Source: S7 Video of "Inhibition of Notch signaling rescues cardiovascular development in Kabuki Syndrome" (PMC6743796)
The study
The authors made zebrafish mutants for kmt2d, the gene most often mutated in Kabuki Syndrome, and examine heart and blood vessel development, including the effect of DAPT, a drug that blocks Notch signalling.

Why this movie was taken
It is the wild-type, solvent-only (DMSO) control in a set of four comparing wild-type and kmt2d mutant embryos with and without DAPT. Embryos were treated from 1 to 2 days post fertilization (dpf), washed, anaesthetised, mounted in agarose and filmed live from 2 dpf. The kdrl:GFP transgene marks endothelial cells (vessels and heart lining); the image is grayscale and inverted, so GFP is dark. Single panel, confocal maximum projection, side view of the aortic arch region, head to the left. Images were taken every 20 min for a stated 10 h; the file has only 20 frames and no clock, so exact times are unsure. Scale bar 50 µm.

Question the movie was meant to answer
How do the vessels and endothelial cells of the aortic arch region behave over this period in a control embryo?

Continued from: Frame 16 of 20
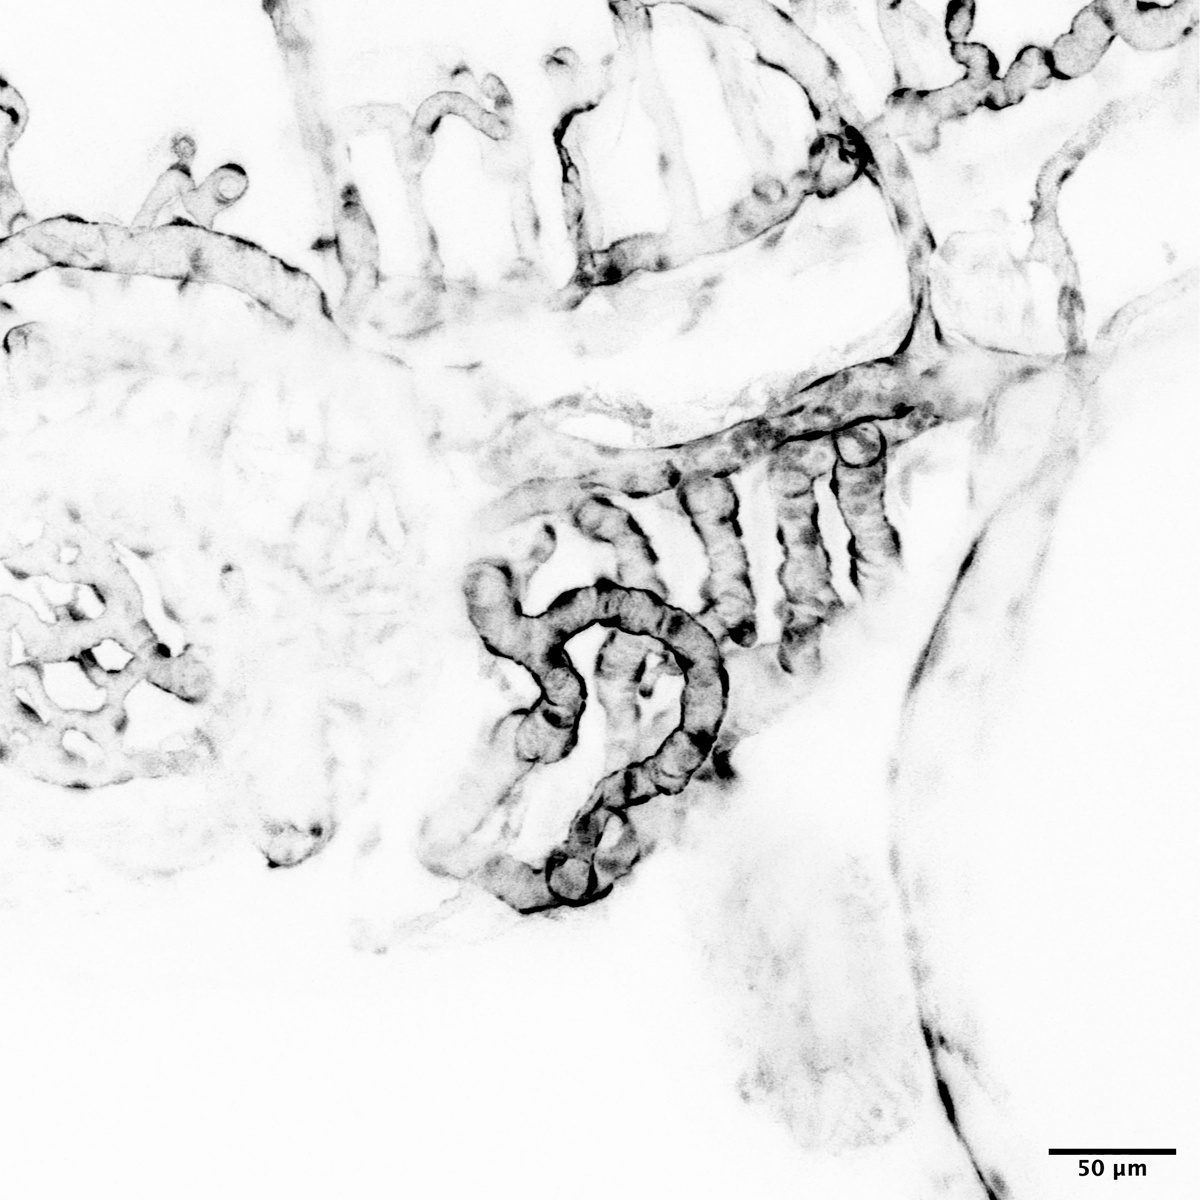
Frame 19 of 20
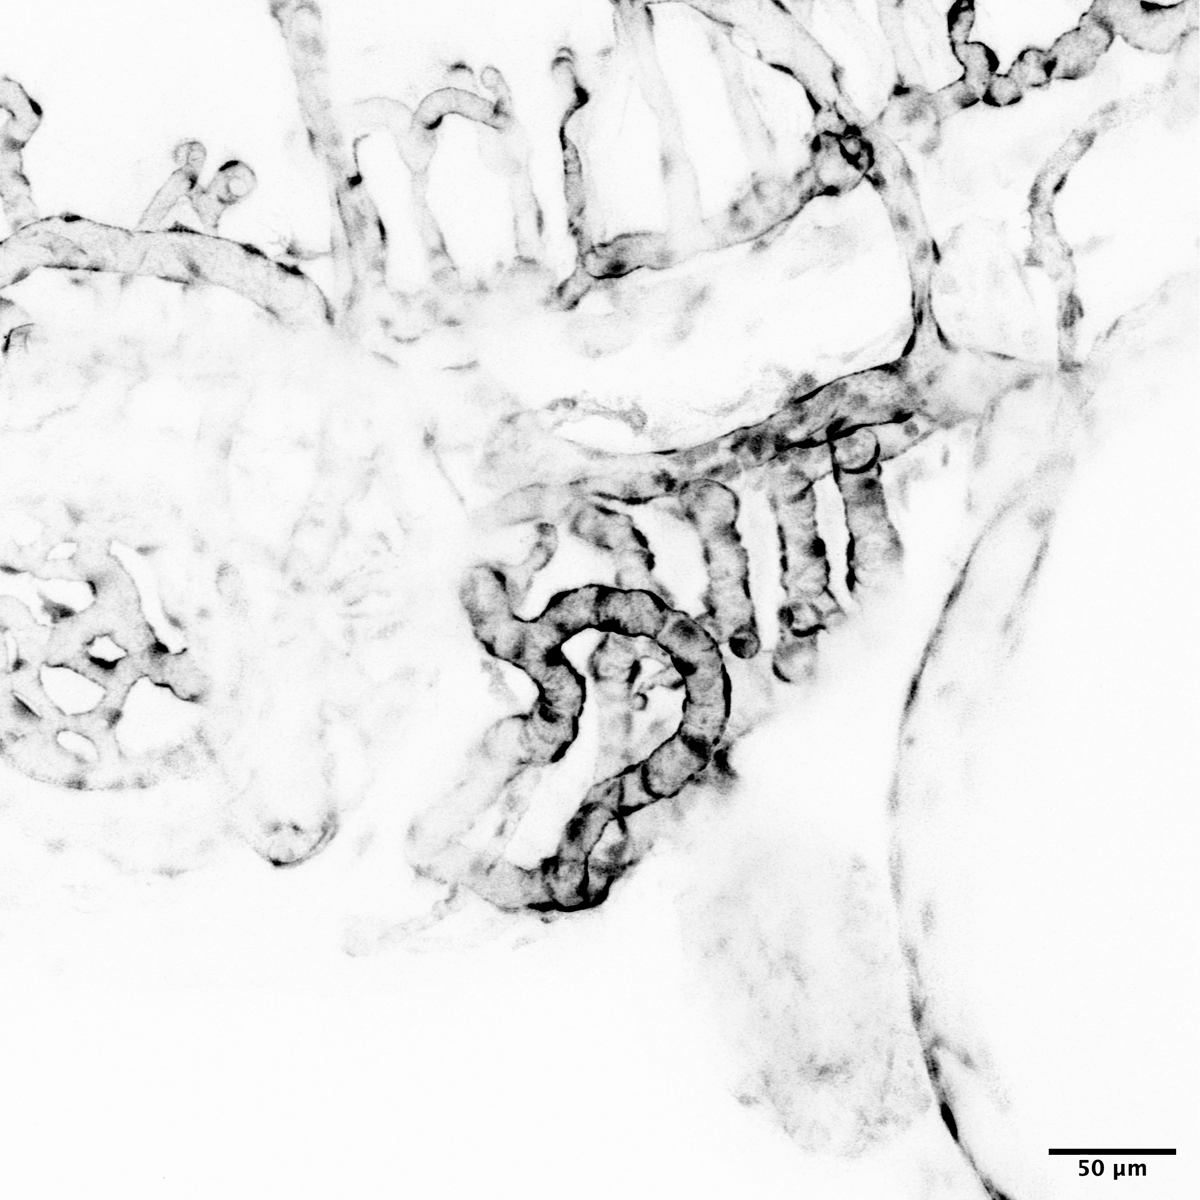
The control arches keep their layout while endothelial cells build small side structures. Inside the first-arch loop, the hanging process lasts through the interval and its solid knob becomes a rounded, pale-centred tip, which strengthens the sprout reading. The pale centre may be an early lumen, and a pale band now runs from it to behind the loop, so it may belong to a branch between deeper arches. The solid knob at the lower end of the second posterior arch becomes a small ring, and the third gains a ring beside its branch toward the fourth. These may be lumenised side branches, perhaps early gill-supply vessels, or bends seen end-on.

In the hindbrain sprout, the cell's leading end first leans farther toward the neighbouring vessel. It then draws that process in and meets the sprout's rounded tip, so strong label runs from base to tip. The cell seems to have tried one direction and settled into its own sprout.

The forward vessel, where the branched tip-like cell once reached out, is now a wide pale-centred tube beside the main head vein, so one sprout has probably matured. Rounded kdrl:GFP-positive cells keep rearranging along the large vessel, with a few now just behind the fourth arch and still no steady build-up at one site.

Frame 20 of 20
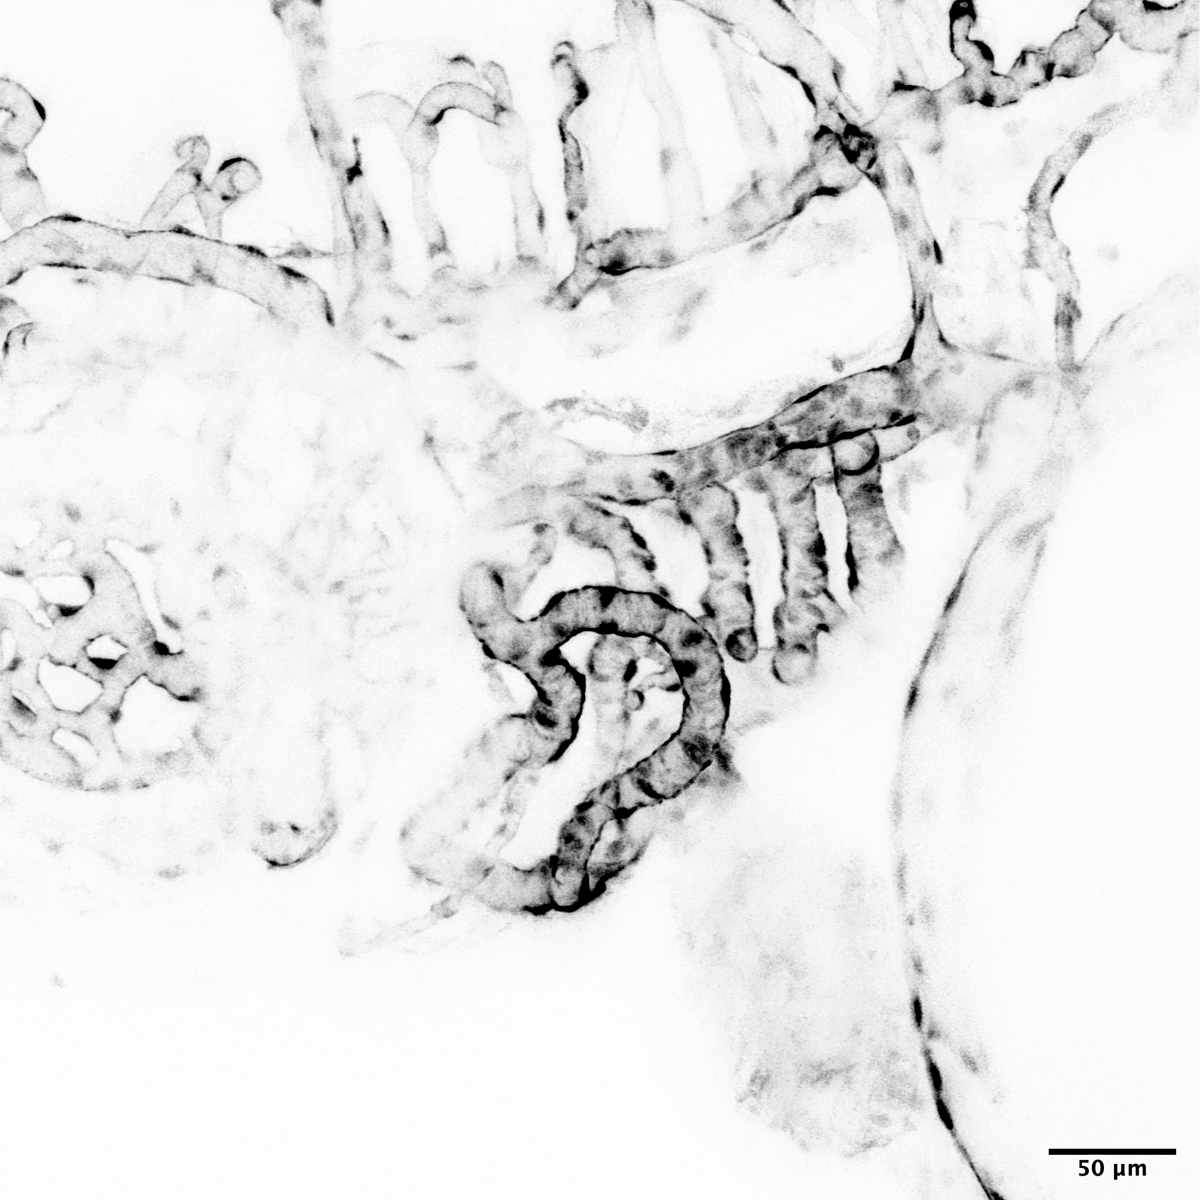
The control arch system ends the movie with its layout intact and its endothelial cells still adjusting local shape. The ring low on the third posterior arch has lost its distinct outline, which suggests a bend or fold in the wall that changes with pulse or viewing angle. The branch beside it remains, with strong label at its lower corner and a wall slanting toward the fourth arch, so it is probably a true bud rather than a passing bulge. The ring at the second arch's lower end persists, as does the fourth's rounded cap.

Inside the first-arch loop, the stalk keeps its rounded, pale-centred tip, which supports a stable sprout but does not prove a lumen. The hindbrain sprout nearly holds its length, and label stays continuous to its tip.

Along the large vessel above the third and fourth arches, the rounded kdrl:GFP-positive cells rearrange again and remain, without visible accumulation. For comparison with the mutants, this control shows steady arches with small branches at their lower ends, active brain sprouts and changing rounded cells nearby; it cannot itself reveal Notch activity.

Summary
The aortic arches carry heart output up the pharynx to the lateral dorsal aortae, while kdrl:GFP-positive endothelium forms and reshapes their walls. From 2 dpf, the four posterior arches, probably 3 to 6, are already continuous tubes. They stay so through frame 20, about 6.3 h later at 20 min per frame or 10 h if the file spans the stated period. Their rounded upper ends change reversibly: the second arch's top is a ring at frames 7 and 13 (about 2 and 4 h), fades at frame 16 (5 h) and is ring-like again at frame 17. Their lower ends branch slightly: bulges on the second and third arches at frame 7 become knobs, and the third's points toward the fourth until the end.

The first-arch loop keeps its connections, but its front limb becomes more sharply curved by frame 13. A small process inside the loop starts as a labelled patch by frame 11, hangs free by frame 16 and lasts to frame 20. In the hindbrain, a strongly labelled endothelial cell climbs an existing pale sprout, its front advancing about 40 µm from frame 7 to frame 20, or roughly 10 µm/h at 20 min per frame; the sprout itself lengthens only about 15 µm. Two other brain sprouts, one forward and one on the rear hindbrain vessel, turn from spiky tip-like cells into pale-centred tubes. Rounded GFP-positive cells change arrangement along the large vessel above the arches throughout.

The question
The movie partly answers it. Frames 1, 7, 13 and 20 show clearly that this control's arches persist without visible loss or fusion, while local contours change and small branches form at their lower ends (frames 7, 13 and 20). Brain endothelium is more active: frames 6 to 18 show one cell extend, pull in its rear, reach toward a neighbouring vessel and then meet the tip of its own sprout.

Individual endothelial cells in the arch walls cannot be followed, because kdrl:GFP does not separate neighbours and projection mixes depths. The vessel over the arches is probably the primary head sinus lying across the lateral dorsal aorta. Flow, division and Notch activity are not shown. One control embryo also cannot establish normal variation or the effects of kmt2d loss or DAPT.

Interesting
1. Rounded kdrl:GFP-positive cells rearrange above the third and fourth posterior arches without lasting accumulation. They may be blood progenitors heading for the thymus, which lies near the primary head sinus (PMC6747487), or macrophages holding GFP. Similar cells occupy this site in another wild-type embryo of the study. Their changing arrangement is certain; whether the same cells move or new ones arrive is not, at these intervals. Photoconversion, with progenitor, thymus and macrophage reporters, would test this.

2. The rear hindbrain vessel looks fairly smooth at frame 1 but beaded from frame 7 onward, while a sprout grows from it. Endothelial growth with buckling, contraction, low flow or imaging stress could cause this. The shape change is clear; its cause is a guess. Red-cell and nuclear reporters would show flow and cell positions, and embryos imaged only at the end would test for light damage.

3. The process with a rounded tip inside the first-arch loop may not be the loop's own branch. From frame 12 a small pale-centred branch leaves the second posterior arch and passes behind the loop, and by frame 18 a pale band joins the process to that region. It could be the start of a ventral link between arches; another wild-type embryo of the study gains a link across its lower arch ends. I am fairly sure of the branch and less sure of the connection. Depth-resolved imaging and angiography would test it.

